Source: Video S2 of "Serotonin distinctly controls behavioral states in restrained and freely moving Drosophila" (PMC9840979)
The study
The authors glue adult Drosophila by the thorax to a glass slide, film them in a restraint assay they call STRIF, and test which factors and which parts of the serotonin system influence what the flies do. They compare this with freely walking flies.

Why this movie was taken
It is part of the basic description of the assay. One restrained fly is shown in a single greyscale panel, with no fluorescent marker. The glued fly can still move its legs, abdomen and wings. Genotype and sex are not stated for this file; the related figure uses wild-type (w1118) flies, and the assay mostly uses males. Words printed at lower left are the authors' own behaviour labels; in the assay, stillness of 5 s or more counts as immobility. Assay recordings were made at 30 frames per second for 5 min; how this clip was cut or sped up is not stated. No clock or scale bar is visible in the frames supplied.

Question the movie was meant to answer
What does a restrained fly do with its legs, abdomen and wings, and how does this change over time?

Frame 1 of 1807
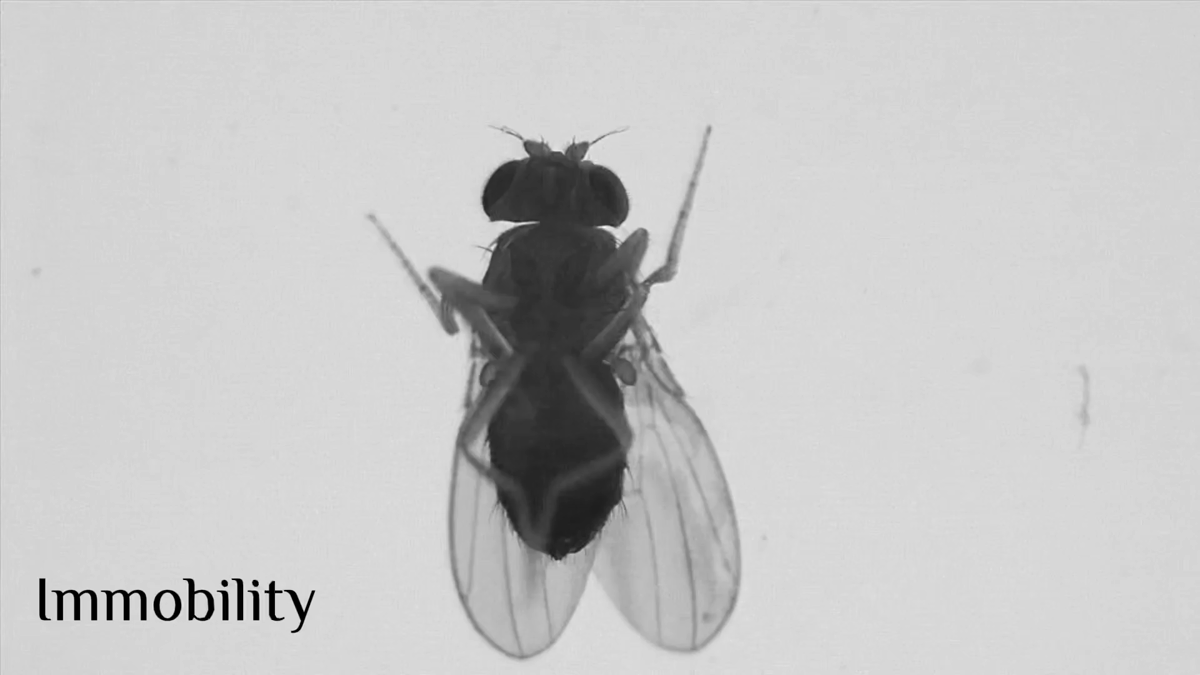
This adult fly is a walking and grooming machine with its thorax fixed: glued by the back, it shows us its underside, with three pairs of legs free to move but with little ground to push against. Motor neurons in the ventral nerve cord, inside the thorax, drive the leg, wing and abdominal muscles. Local circuits there can generate rhythmic leg movements, while descending neurons from the brain help decide when to start, stop or switch actions. Leg sense organs normally report joint angle and body load, so restraint on the back removes body weight and most ground contact while leaving joint sensing intact. Serotonin neurons in the brain and nerve cord modulate these circuits; the assay asks how they influence the balance between struggling, grooming and quiet under inescapable restraint.

The authors label the present state immobility, and the posture fits it. The hind legs are flexed over the abdomen with their feet converging near its tip, the forelegs are folded, and the midlegs hold their tarsi out to the sides, where they may reach the slide. The wings lie back beyond the abdomen rather than raised for flight. The bent joints probably reflect resting muscle tone and passive joint forces rather than limp paralysis. One frame cannot show how long the stillness lasts, nor whether it is rest, sleep or a pause between struggles.

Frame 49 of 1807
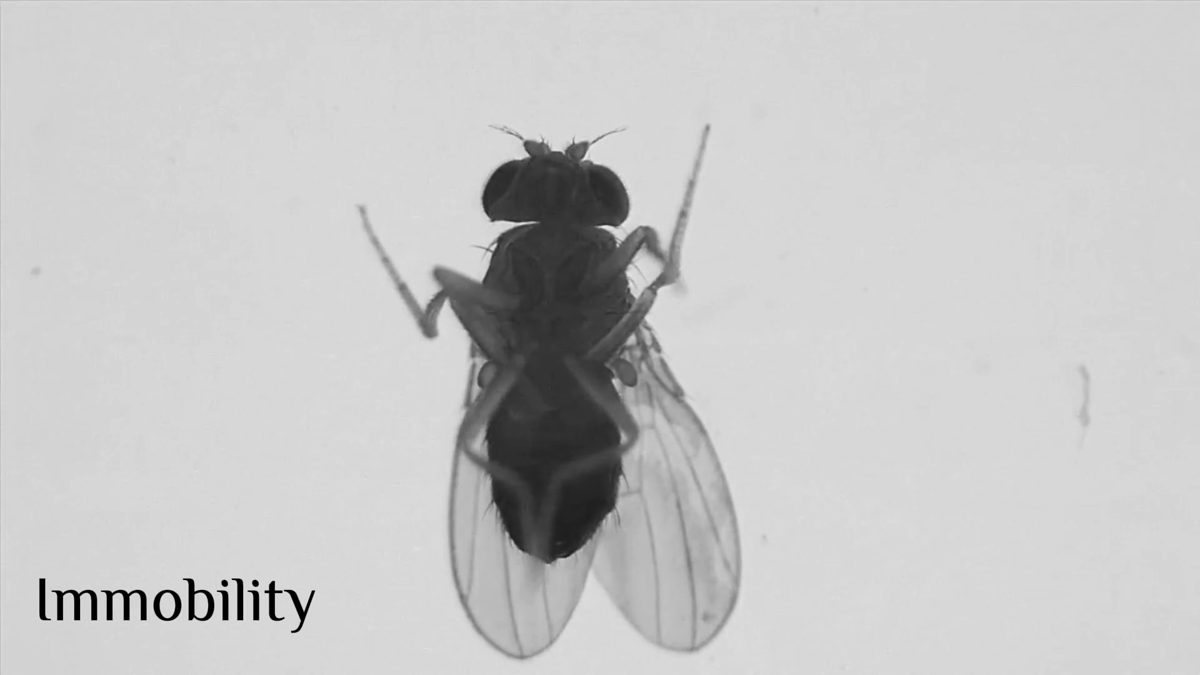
The fly stays in its quiet state, but the motor system is not silent: small, separate adjustments break the stillness without growing into a struggle. By frame 9 one foreleg has opened outward at the joint beyond its femur, and it then holds that pose. Near frame 49 the midleg on the other side shifts outward, and the abdomen leans slightly with a small change at the hind legs. The wings stay back.

A foreleg that moves once and then holds suggests a brief burst of motor-neuron firing followed by low, steady tone, rather than the repeated cycling of walking or grooming circuits. Passive settling of an unloaded leg could look similar. The later shift of leg and abdomen together is probably active, and may be either an isolated twitch or the first sign of arousal. If the clip runs at 30 frames per second, this is only about 1.6 s, too short to test the 5 s criterion.

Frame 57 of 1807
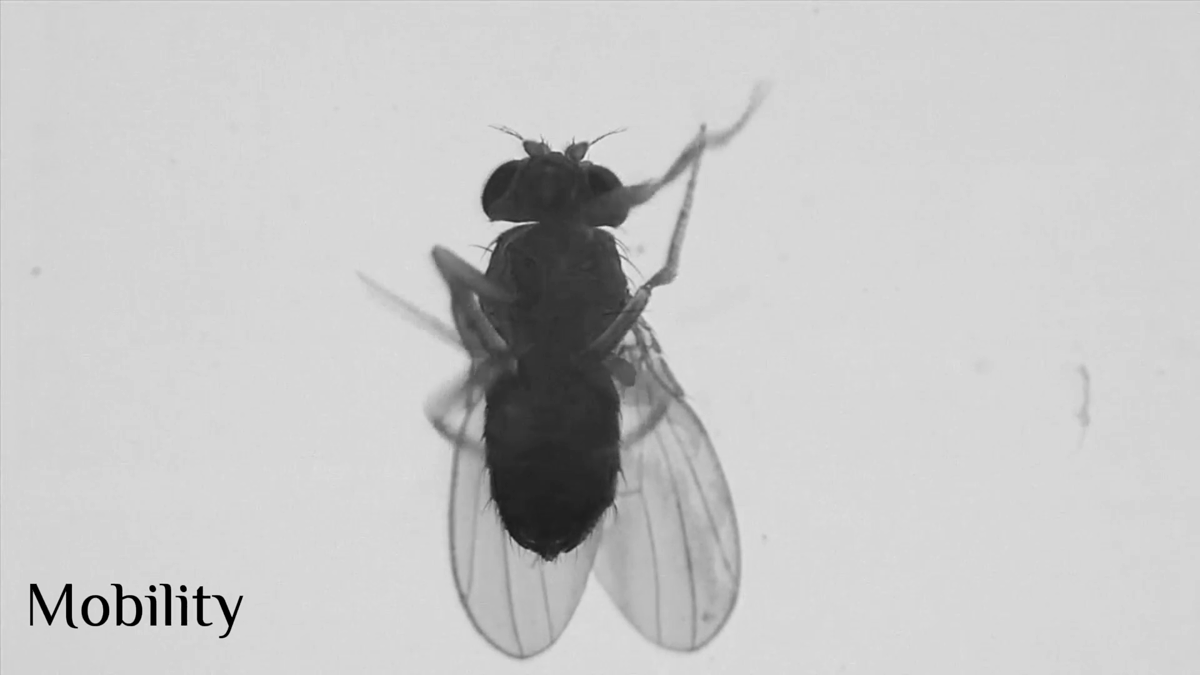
The fly breaks out of quiet into active movement, and the small shifts at frame 49 now look like its onset. One midleg straightens outward first and then folds back. The opposite foreleg then reaches past the head, while both hind legs swing away from the abdomen tip. The other midleg and the folded foreleg barely move, and the wings stay back, so the flight motor is not visibly engaged.

Within about 0.3 s (if 30 frames per second), drive has reached motor pools of all three leg segments, but not every leg. Probably a descending or internally generated arousal signal releases leg circuits in the nerve cord. The hind legs move together, unlike the alternation of tripod walking, and no legs rub each other or the body as in grooming. Struggling or searching for a foothold fits better, though the sequence is short. The foreleg that reaches is the one that had half opened by frame 9, so that early twitch may have been a first, subthreshold recruitment of the same leg circuit.

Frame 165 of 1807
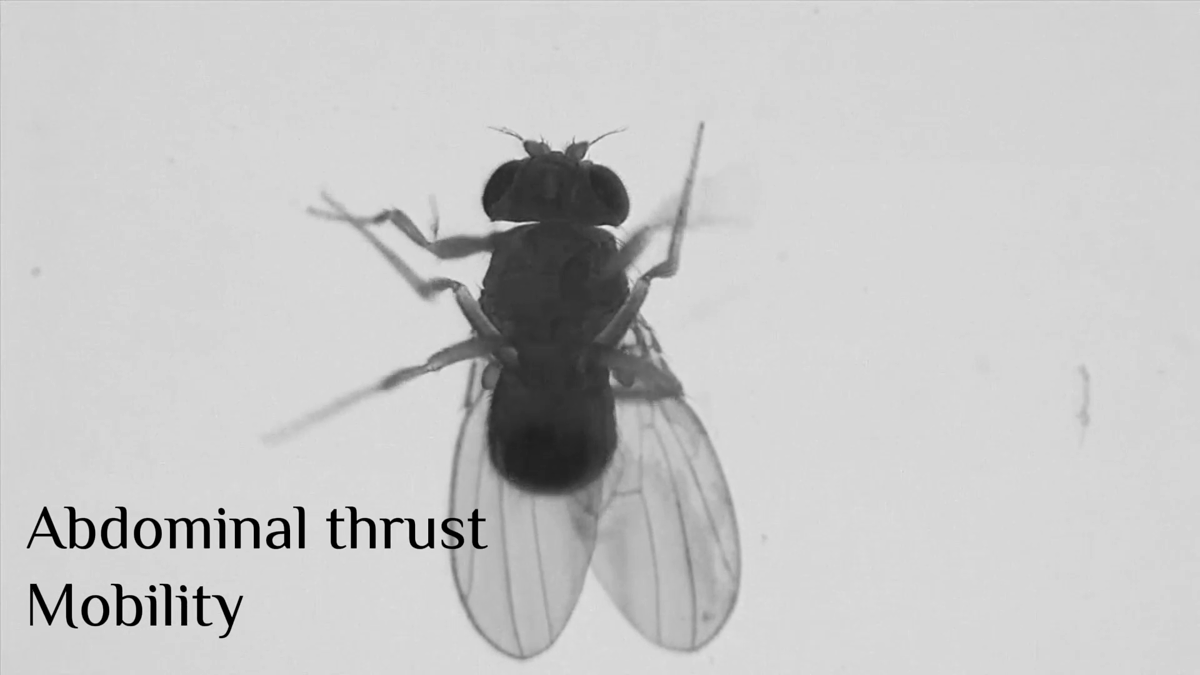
The fly's first burst of leg movement subsides, then a stronger struggle recruits the abdomen. By frame 93 the forelegs are folded back and both hind legs flexed over the abdomen, roughly the resting pose. The hind tarsi meet and cross beyond its tip and keep shifting until about 149, so rubbing there is possible. One midleg opens by frame 129 and its neighbouring foreleg reaches past the head by 147. At 165 the forelegs and hind legs are spread while the abdomen looks about a third shorter, its end rounded and blurred.

That foreshortening suggests the abdomen is flexing toward the belly and the camera, within about 0.3 s if 30 frames per second; retraction of its segments could contribute. The hind legs unfold and swing out as the curl starts. Probably a shared descending command drives leg circuits together with abdominal motor neurons at the rear of the nerve cord, perhaps as an escape effort. Yet the opposite midleg stays nearly fixed and the wings stay back, so recruitment is selective. The lull keeps its mobility label, consistent with the 5 s immobility criterion.

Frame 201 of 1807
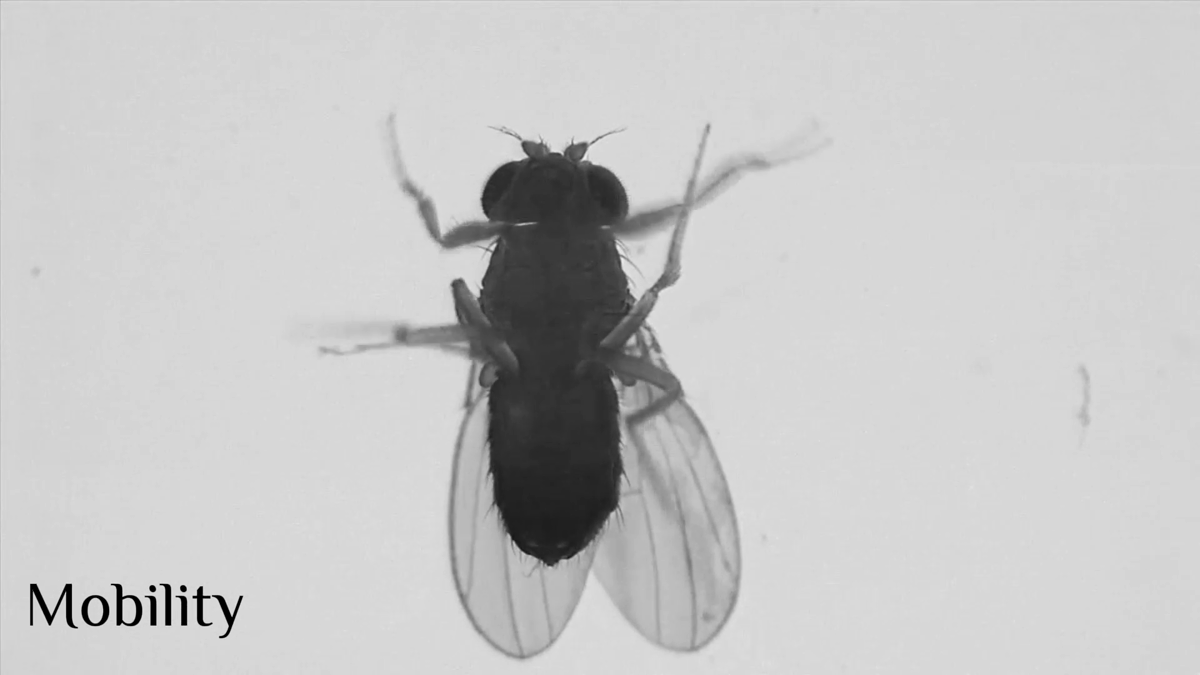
The fly completes one abdominal thrust: it curls the abdomen toward its belly, holds it there, and releases it. The abdomen looks shortest around frames 177 to 185, about 40% shorter than at rest, with a dark, rounded end where light probably crosses doubled-up tissue. It is lengthening by 193 and straight by 197 to 201, its tip bristles back in focus. That return to focus favours bending toward the camera over the simple retraction I allowed for earlier.

The deep hold lasts roughly 0.6 s and the release only about 0.25 s if 30 frames per second. Probably sustained firing to ventral abdominal muscles keeps the curl; when it stops, elastic cuticle, hemolymph pressure or dorsal muscles straighten the body.

During the deepest curl both forelegs reach forward while the midleg and hind leg on one side swing and refold, as if the whole body were pushing for purchase. Legs keep moving after the abdomen straightens, so the two outputs are coupled but separable. The opposite midleg remains nearly fixed, perhaps held by tone, by glue or by its foot resting on the slide.

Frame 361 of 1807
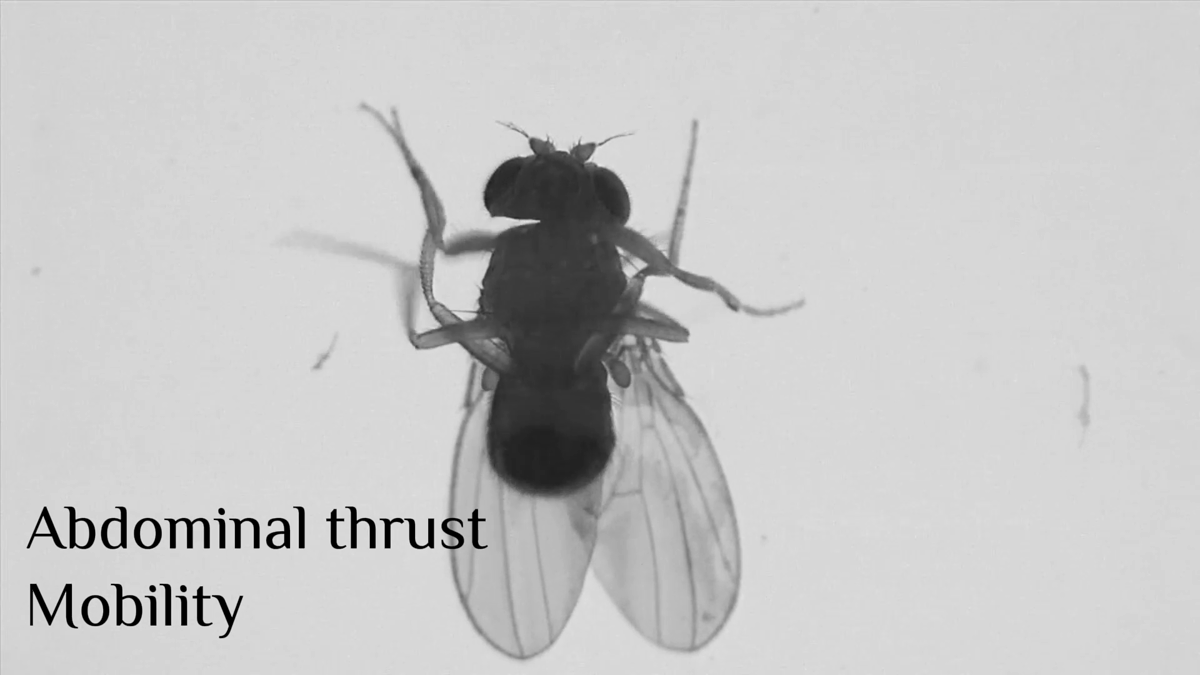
The fly keeps struggling with its legs alone for several seconds, then adds a second abdominal curl, which the authors now label an abdominal thrust. From frame 201 to about 309 the abdomen stays straight while the hind legs go from both flexed (254) to one or the other extended (281, 308), with no fixed pairing evident. The forelegs reach ahead and draw back. By 317 the folded midleg has opened forward and the abdomen begins to lean to one side; by 325 the head has rolled too, so abdominal and neck muscles join more than a second before the curl. Only after 353 does the abdomen shorten, losing over a third of its length in about 0.3 s if 30 frames per second, its end dark and rounded.

Leg effort is thus sustained while the curl is intermittent, strengthening the view that they are separable. The long curl-free stretch, with a lean first, suggests that curling needs extra drive, perhaps when arousal peaks; midleg opening also came before the first curl, but two cases cannot establish a fixed sequence.

The mobile midleg's foot releases a loose fibre near frame 229, which then stays put, so that foot can probably reach the slide: this fly is not wholly without ground. The wings stay back, and the least mobile midleg shifts only slightly.

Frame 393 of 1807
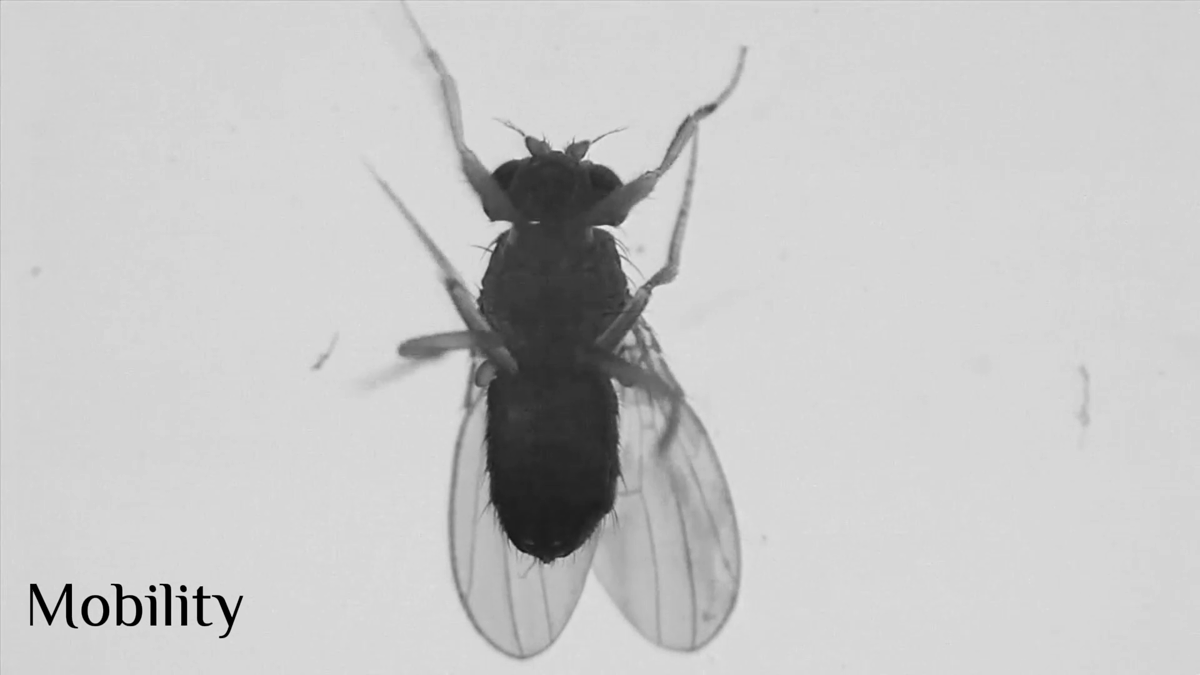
The fly deepens its second abdominal curl, then releases it as the forelegs fling forward together. The abdomen is shortest near frame 373, still curled at 377 and straight by 388, its bristles sharp again. That release takes about 0.3 s if 30 frames per second, much like the first, so the thrust looks like a repeatable motor act. Probably firing to the ventral abdominal muscles stops, and elastic cuticle, hemolymph pressure or dorsal muscles straighten the body.

Both forelegs start their sweep before the abdomen lengthens and stay ahead of the head afterward, recalling the foreleg reach during the first curl. This suggests loosely shared timing, perhaps from neurons linking front and rear of the nerve cord. The hind legs kick outward near 366, refold by 377, then point in different directions at 388, so left-right coupling is flexible.

One foreleg overlaps its neighbouring midleg until the sweep; contact or rubbing is possible but not resolvable. The opposite midleg remains almost still and the wings stay back. Leg struggling continues as the thrust label disappears.

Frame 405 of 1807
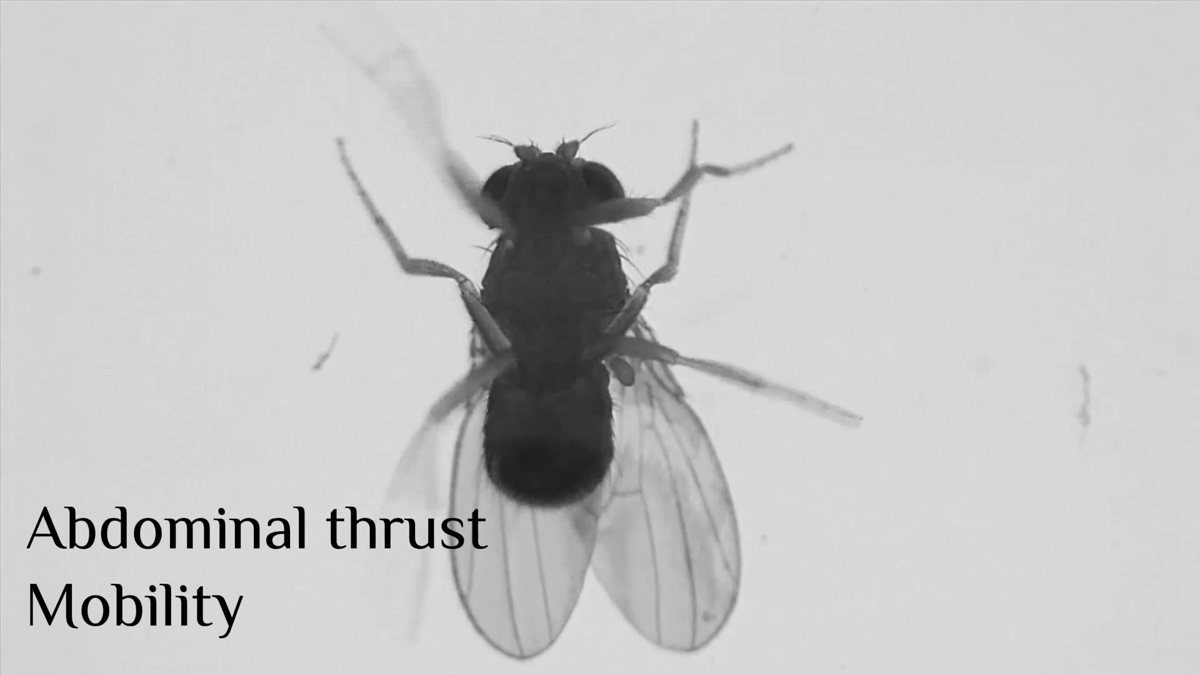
The fly launches a third abdominal curl almost straight after the second. The abdomen is still straight at frame 397, but by 399 it is slightly shorter, and by 405 it is roughly 30% shorter with a dark, blurred, rounded end. If 30 frames per second, the curl develops in under 0.3 s, after a pause of about 0.5 s, against more than 5 s between the first two. Thrusts thus have no fixed period and can come close together. Probably drive to the ventral abdominal motor neurons outlasts a single act and fires again while arousal is high.

The hind legs fold at 397, then unfold: by 405 one is straight outward and the other is swinging back, like a coordinated push. The mobile midleg opens widely only after shortening begins, so midleg opening does not always lead the curl. The opposite midleg still barely moves, and the wings stay back with halteres sharply outlined, giving no sign of flight drive.

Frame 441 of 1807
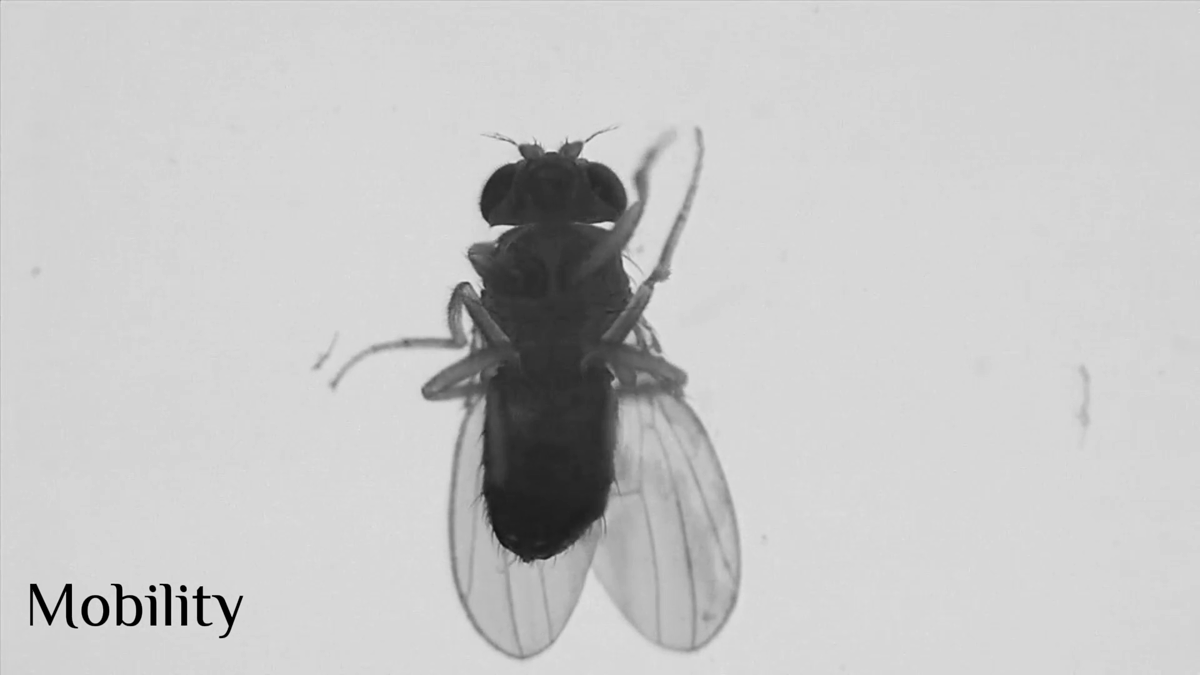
The fly completes its third abdominal thrust and then draws most of its legs in, so this episode ends as a whole-body effort winding down. The curl is deepest between frames 413 and 417, where a pale line crosses the dark abdomen, probably a gap or thinner cuticle between doubled-up segments. The abdomen is lengthening by 423 and straight by about 437. Most of that release takes about 0.4 s if 30 frames per second, slower than the roughly 0.25 s of the first two, so ventral muscle drive probably fades more gradually here rather than stopping abruptly.

The mobile midleg refolds between 417 and 423, while the abdomen is still clearly curled, and both hind legs are flexed by 429. The forelegs follow out of step: one folds while the other reaches forward, then starts to draw back. Leg extensor drive thus seems to drop near the curl's peak, suggesting a shared command with separate local endings. The opposite midleg barely moves, and the wings stay back.

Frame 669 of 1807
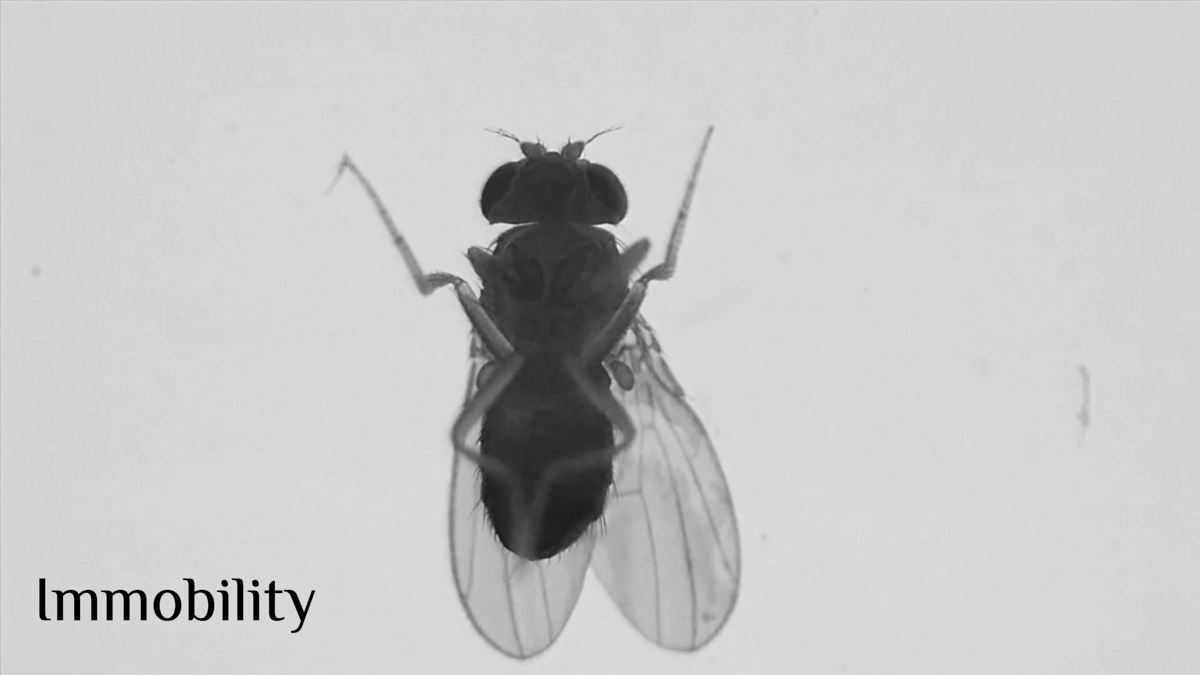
The fly's struggle dies away leg by leg and gives way to quiet, now labelled immobility. One foreleg is already folded and stays so, while the other alone keeps reaching ahead and folding (465 to 537). By 517 both hind legs have swung back, their feet together past the abdomen tip and shifting until about 561, so brief rubbing is possible but not shown. That last foreleg is folded by 549. The mobile midleg then unfolds outward, and from 593 to 669 (about 2.5 s if 30 frames per second) all legs nearly hold their pose, with only slight hind-leg shifts. No abdominal curl appears.

The hind-leg pose resembles that of frame 1, suggesting a default set by low muscle tone and passive joint forces. The still midleg is not inert: its foot shifts a little outward at 477, in step with a larger move of the mobile midleg, and eases back by about 580. That weakens my guess that glue holds it. Arousal drive has probably fallen, or inhibition has risen. In other studies, serotonin released in the nerve cord slows walking (PMC10002024), but its role here is untested, and fatigue could also contribute.

